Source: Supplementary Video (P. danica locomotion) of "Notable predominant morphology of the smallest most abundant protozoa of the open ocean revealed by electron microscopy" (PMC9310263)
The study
The authors sort small heterotrophic flagellates from Pacific and Atlantic seawater, measure their cells and flagella by electron microscopy, and use simple geometric models of flagellar beating to estimate how the cells move and meet bacterial prey.

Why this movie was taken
Pteridomonas danica, a cultured coastal bacterivorous flagellate, serves as a proxy for the oceanic cells. This is live light microscopy of P. danica with abundant bacterial prey, apparently the large-size isolate (about 3.1 µm cell diameter), though the file does not name the isolate. The image is a single greyscale panel with no fluorescent marker or treatment mentioned. There are 164 frames of 1200 by 897 pixels; frame rate and the exact optical method are not given, and no clock is printed. The scale bar reads "100 pixel", with no conversion to µm. The paper does not label individual objects in the frames.

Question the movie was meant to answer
How do live P. danica cells move, and how fast, for comparison with the speed estimated by the model?

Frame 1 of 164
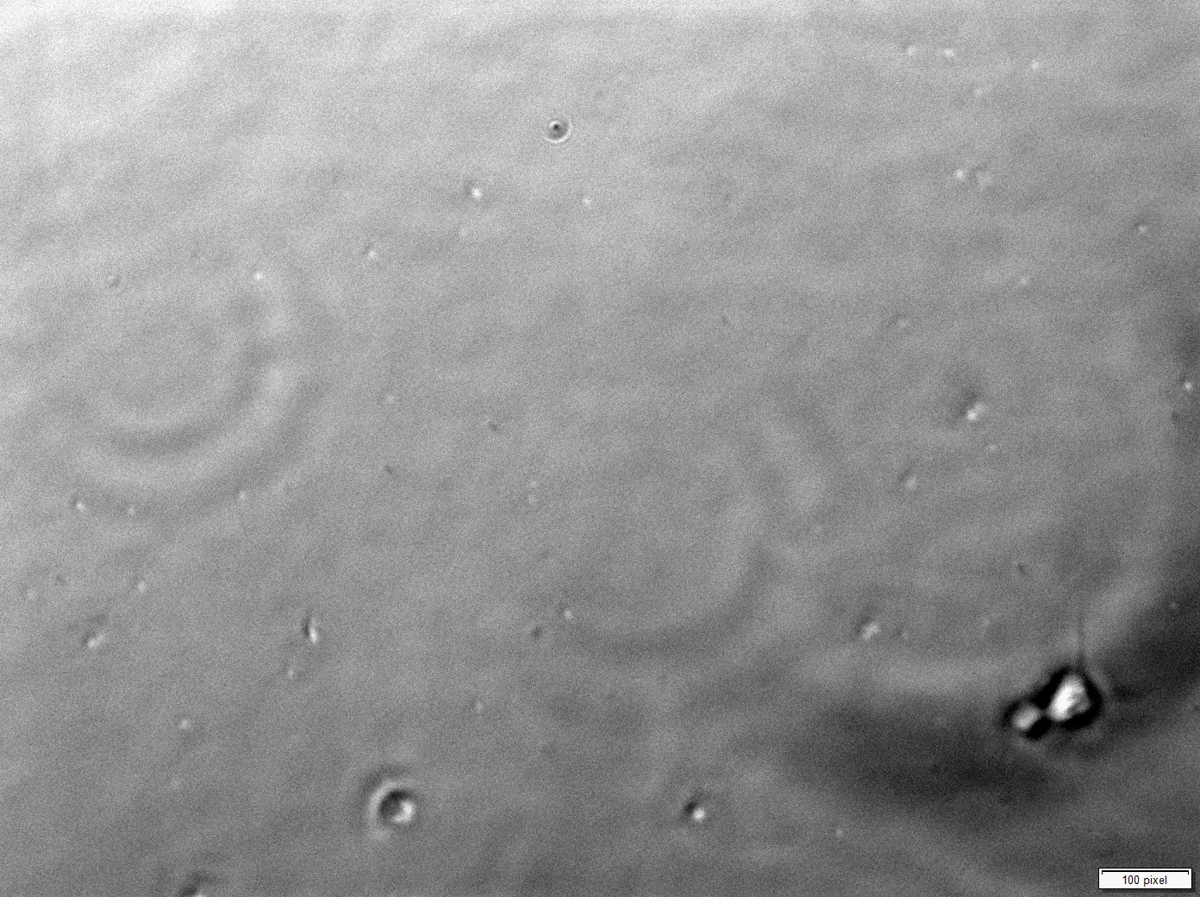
Pteridomonas danica is a tiny bacterivore that both swims and feeds with one anterior flagellum. From other work on pedinellids, this flagellum passes waves from base to tip, and its stiff tubular hairs reverse the thrust, so the cell swims flagellum-first while drawing water toward itself. At this size viscosity dominates and a cell stops almost at once when beating stops. The current carries bacteria to a ring of microtubule-supported tentacles around the flagellar base, where they are caught and engulfed. A trailing stalk can anchor the cell, turning swimming thrust into a feeding current. The movie tests how, and how fast, free cells actually move, against the speed predicted from flagellar geometry.

At the start, bacteria-sized particles lie scattered through the medium, consistent with abundant prey. The likeliest flagellate is the strongly refractile body at lower right, several times wider than those particles. A fine straight thread leaves it, possibly the flagellum or stalk, and a smaller body touches its side, perhaps a bacterial clump, debris or another cell. Debris remains possible for the whole pair. The rounded body at lower left may be another cell, out of focus. Tentacles are not resolved, and one frame cannot show whether anything is swimming, anchored or beating.

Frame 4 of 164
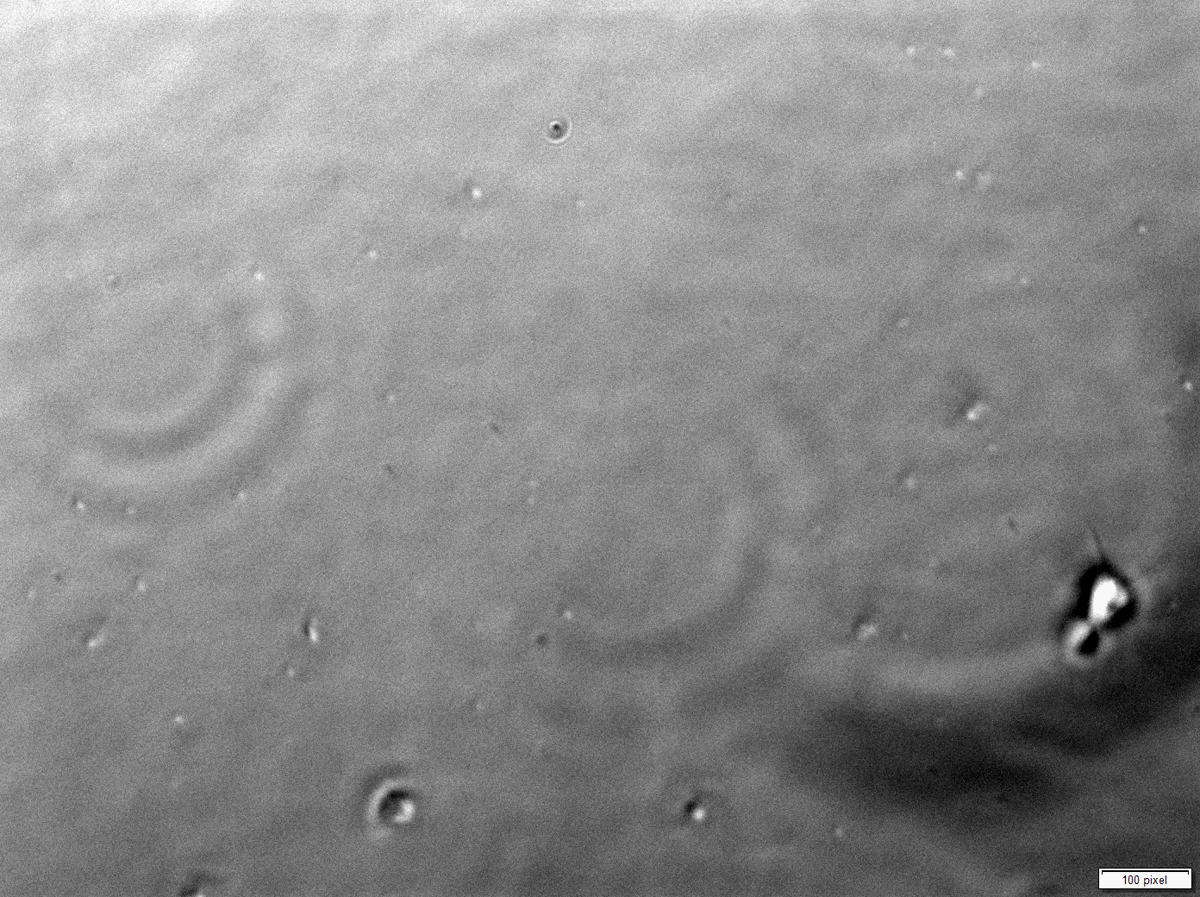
The refractile body is a swimming cell, almost certainly *P. danica*: it advances about two of its own diameters in three frames at a fairly even pace, while most surrounding particles stay put, so bulk flow is not carrying it. At this scale steady progress needs continuous thrust, so its flagellum is probably beating throughout. The fine thread stays at the leading side, which favours the anterior flagellum over a trailing stalk and fits the flagellum-first swimming known in pedinellids. Its waves are not resolved; a planar beat viewed edge-on could look straight.

The cell also turns. The smaller body swings from its flank to its rear as the thread tilts the same way, so the pair rotates nearly as one unit. The companion is therefore attached, perhaps a clump of bacteria or debris, and must add drag and could bias steering. One nearby rod moves ahead, not toward the cell, suggesting a motile bacterium; no capture is visible. Without a frame interval, speed remains unknown.

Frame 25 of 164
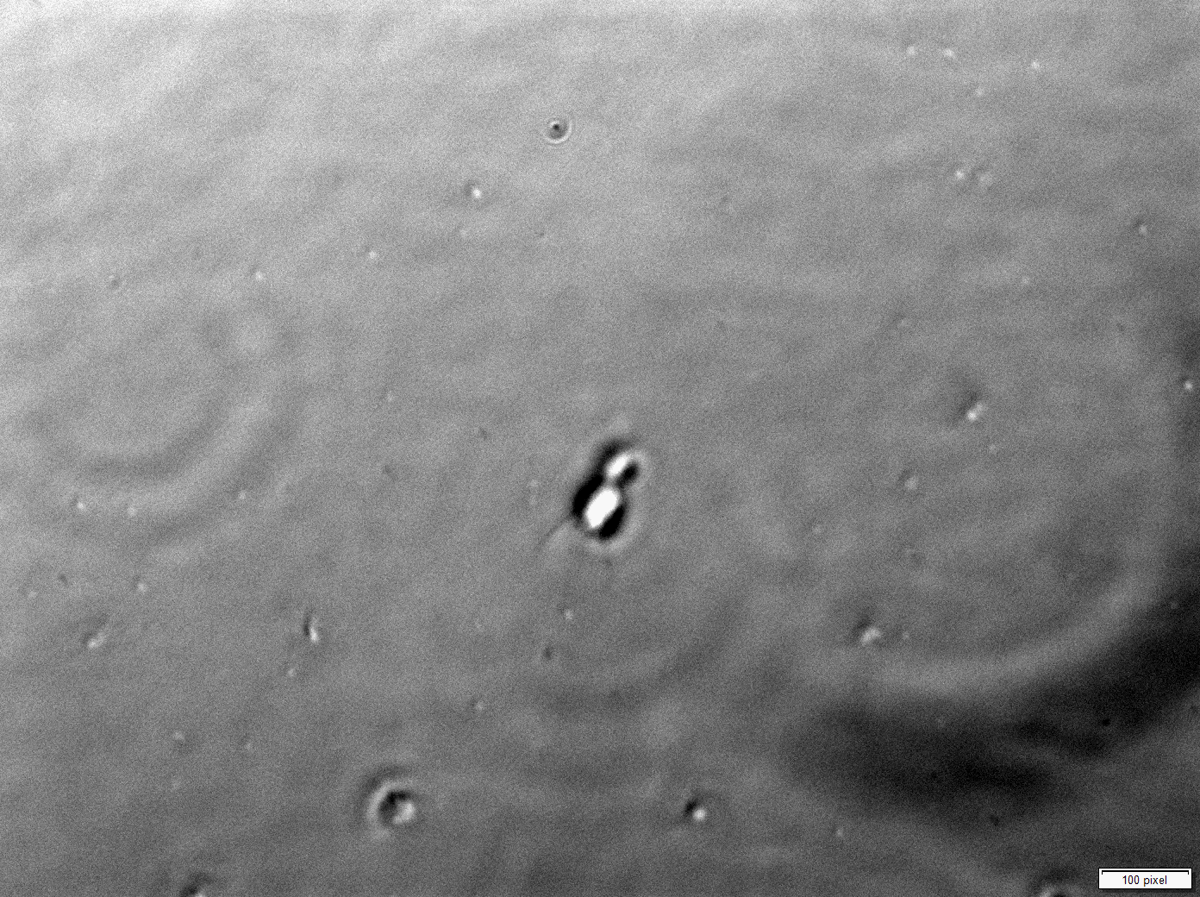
The *P. danica* cell cruises around a steady arc, swinging its heading through about half a turn without stopping. Since frame 4 it has travelled roughly fourteen apparent cell diameters at close to two-thirds of a diameter per frame, so flagellar thrust is probably uninterrupted. It turns always the same way, about nine degrees per frame on a radius of roughly four diameters. Such gradual turning suggests a constant torque, not discrete reorientations. An asymmetric beat, off-axis drag from the companion, or interaction with a nearby glass surface could each supply it; in sperm, an asymmetric planar beat gives a circular path (PMC8249298). The cell stays fairly sharp, so its path lies close to the focal plane.

The companion trails throughout, confirming firm attachment; it could hang from the stalk, though no stalk is resolved. The leading thread now needs more caution: fine lines flank the front, at several points on both sides, so they may be edges of a blurred beat envelope, or tentacles.

The cell passes close to one particle that stays put, perhaps stuck to the glass, and no capture is visible.

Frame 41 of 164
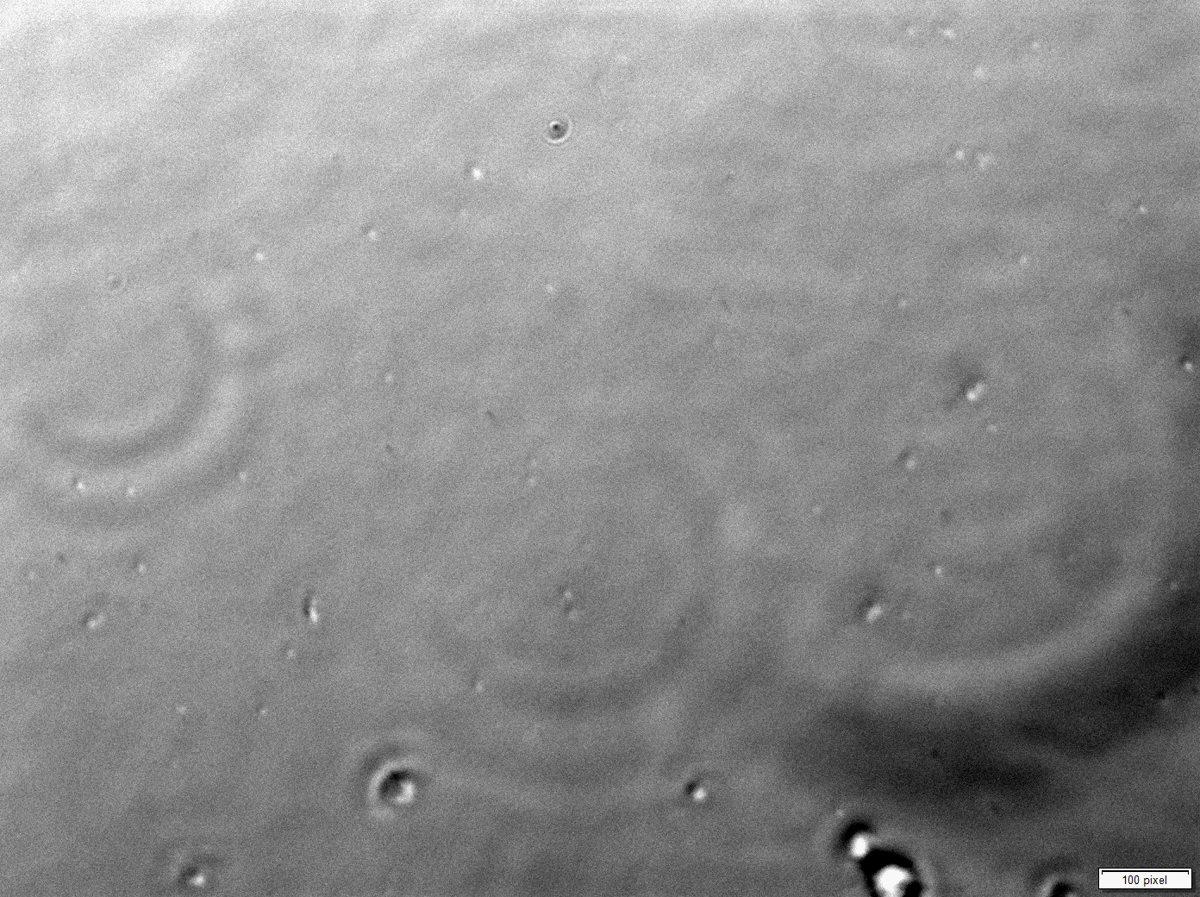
The *P. danica* cell keeps its thrust but loses most of its turning bias. Its axis swings the same way through only about 55 degrees more, nearly all before frame 36, and then holds almost straight. The persistent torque inferred at frame 25 has therefore weakened, perhaps through a more symmetric beat or a changed distance from the glass.

Pace also varies. The cell meets one particle directly and, while overlapping it at frames 33-35, slows from about two-thirds of a diameter per frame to a third, then recovers in the next step. Brief contact or close-range drag would explain this. The particle is left in place: it was probably stuck to the glass or at another depth. From about frame 38 the cell slows again to roughly 0.4 diameters per frame. The edge now clips the cell, but its companion shows the same slowing after allowing for a small shift of the whole field, so this is real.

Fine lines again project on two sides of the front, and the clearest points ahead, toward the inside of the turn. That fits an asymmetric beat envelope, but tentacles remain possible.

Another speck shifts nearer its neighbour as the cell passes, perhaps pulled by the cell's flow, or itself a motile bacterium. No capture is visible.

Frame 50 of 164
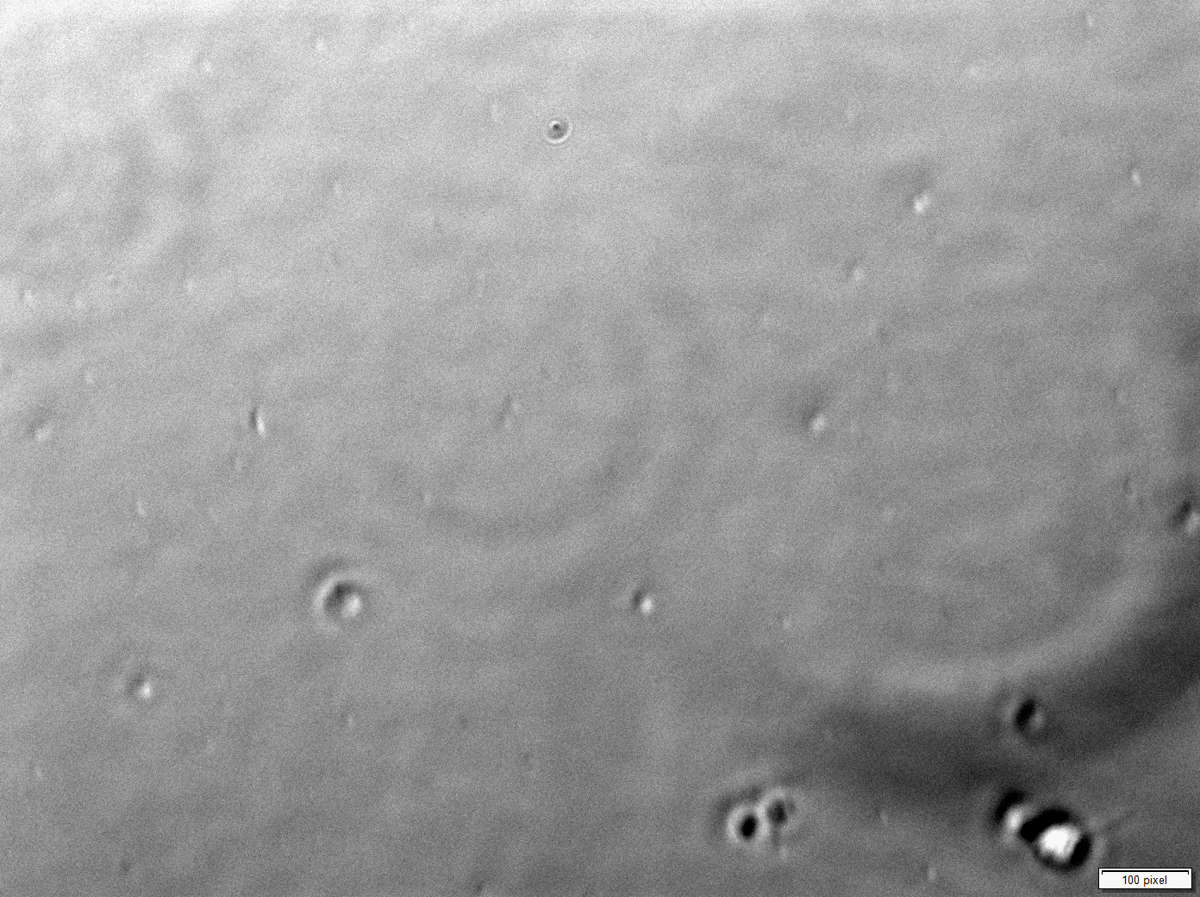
The *P. danica* cell keeps swimming and regains its pace. The surrounding particles shift together, probably because the stage was moved to keep the cell in view, so its motion has to be read against them. Measured that way, it covers about four and a half apparent diameters in nine frames: the slow patch, near 0.4 diameters per frame on average, lasts until about frame 45, then the cell returns to nearly 0.6. The slowing seen at frame 41 therefore did not develop into a stop, and flagellar thrust weakened or met more resistance without ceasing.

The axis through cell and companion turns by roughly another 25 degrees in the same sense, less than three degrees per frame, so its course stays much straighter than in the first loop. The companion still trails. A fine line again projects ahead, toward the inside of the turn. That recurrence modestly supports a flagellum held or beaten asymmetrically, though the beat is still unresolved.

One neighbouring body drifts about half its width in the cell's direction as the cell passes, perhaps entrained by its flow or moving by itself. The rounded body suspected in frame 1 of being another cell holds station among the particles, so it is not swimming. No capture is visible.

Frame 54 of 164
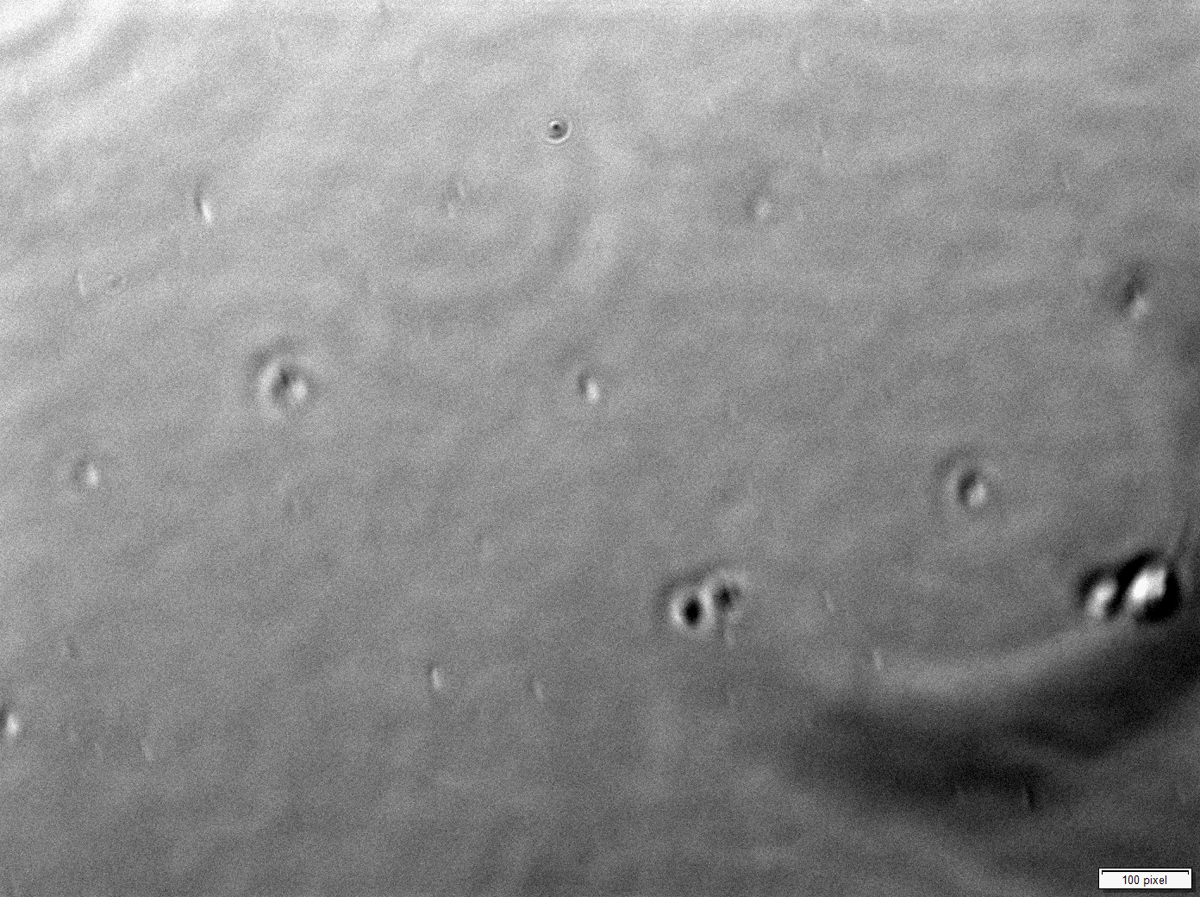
The *P. danica* cell is turning harder without losing pace, so thrust and steering torque can evidently vary separately. Corrected for the shared stage shift, it covers about two and a half to three apparent diameters in four frames, near two-thirds of a diameter per frame. Over those frames the cell-companion axis swings about 40 degrees in the same sense, several times faster per frame than between frames 41 and 50. At nine or ten degrees per frame, this matches the first loop, so an earlier turning state has probably resumed after a nearly straight stretch.

The companion still trails directly, so its drag alone poorly explains the change; a more asymmetric beat or a changed interaction with the glass is likelier. The leading thread rotates with the body, holding a similar angle toward the inside of the turn, and the cell's travel lies roughly between body axis and thread. That fits off-axis flagellar thrust, though the beat remains unresolved.

A nearby body shifts slightly away and changes contrast as the cell passes, then largely stops, consistent with disturbance by its flow. It is not captured.

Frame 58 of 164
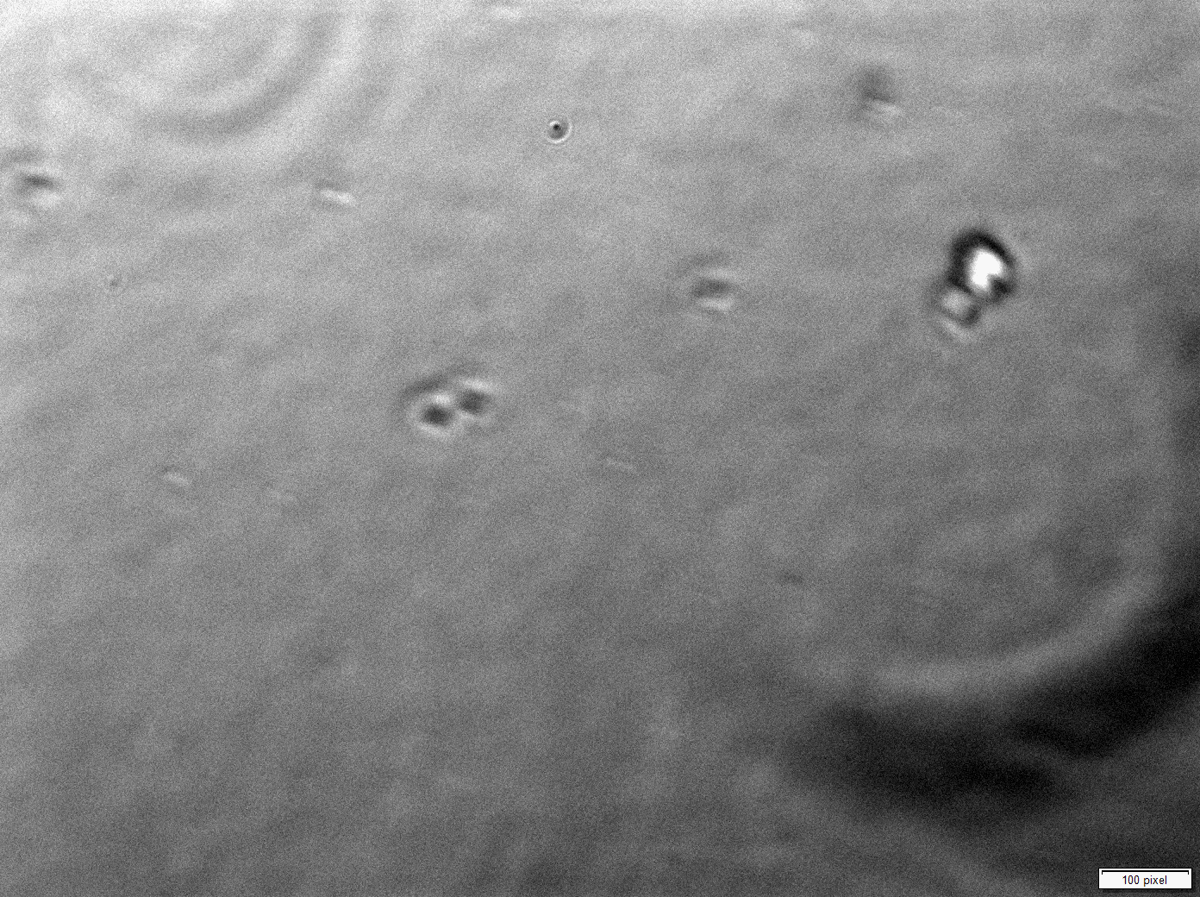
The *P. danica* cell sustains its renewed turn, so the stronger steering torque is a lasting state rather than a brief jerk. Measured against the stationary neighbours, which slide together as the stage moves, the cell covers another two and a half to three diameters in four frames. Its cell-companion axis swings about 45 degrees in the same sense, spread over every step. Thrust is therefore probably unbroken, and the turning radius is roughly three to four cell diameters. That is only slightly tighter than the first loop, at about four, and contrasts mainly with the nearly straight stretch between them.

Travel again points toward the inside of the turn, about 20 degrees off the average body axis, as expected if the flagellum pulls off-axis; sideways interaction with glass remains possible. The companion still trails, so its attachment survives the turn.

The leading thread fades from view, but motion blur and a focus change also smear the neighbours, so this does not show that beating has changed. The neighbour disturbed at frame 54 now holds station with the rest, and no capture is visible.

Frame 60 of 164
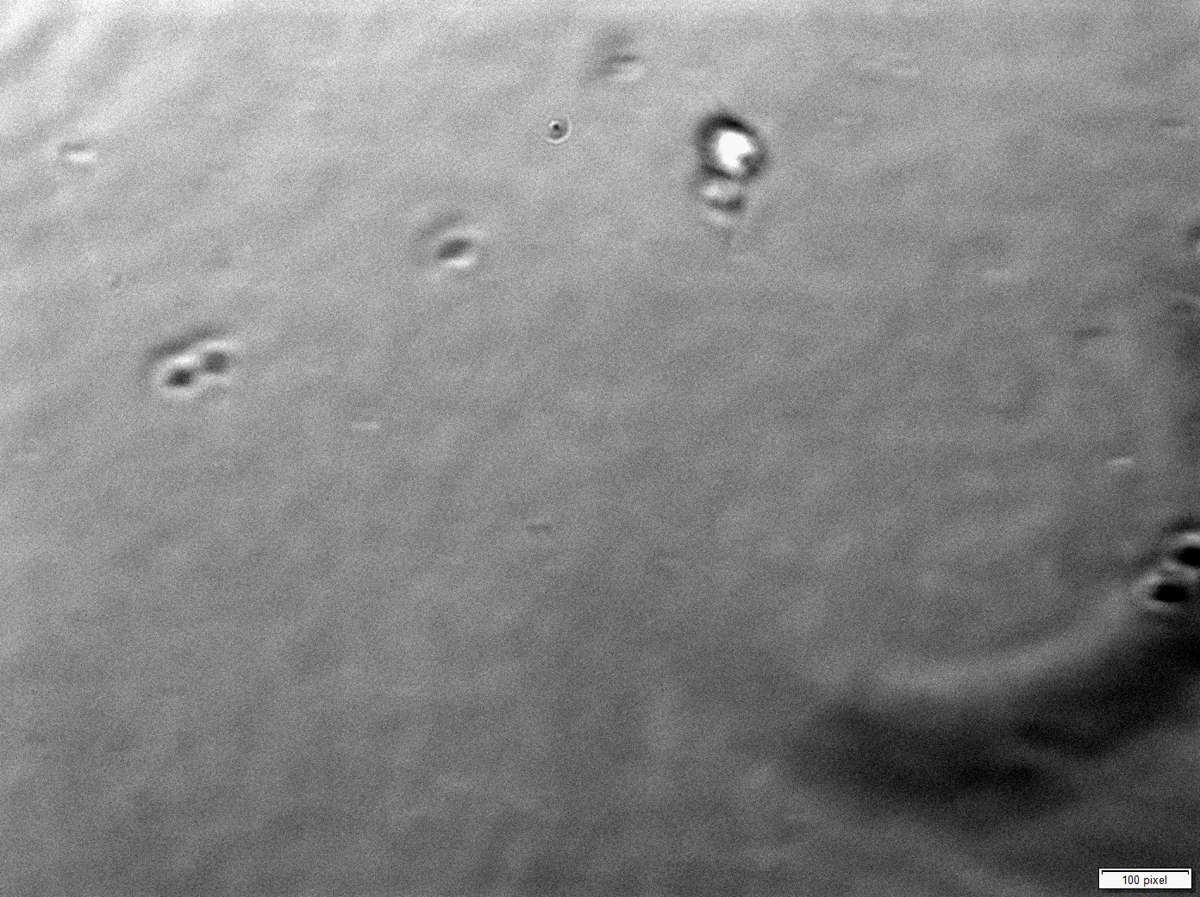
The *P. danica* cell is still in its tight turn at undiminished pace, so thrust and steering torque are probably both being sustained. The neighbouring bodies slide together as the stage moves; measured against them, the cell gains about one and a quarter diameters in two frames, again near two-thirds of a diameter per frame. Its cell-companion axis swings roughly 20 degrees further in the same sense, and travel again lies nearly 20 degrees toward the inside of the turn from the average axis. This repeats the offset seen before, as an off-axis flagellar pull would produce, but does not exclude glass-induced drift.

The companion remains attached behind. A faint thread now extends beyond it, possibly the trailing stalk, which would fit the companion hanging from it; one weak frame cannot establish that. The leading flagellum is at best barely visible. The stationary neighbours hold their spacing, and no capture is visible.

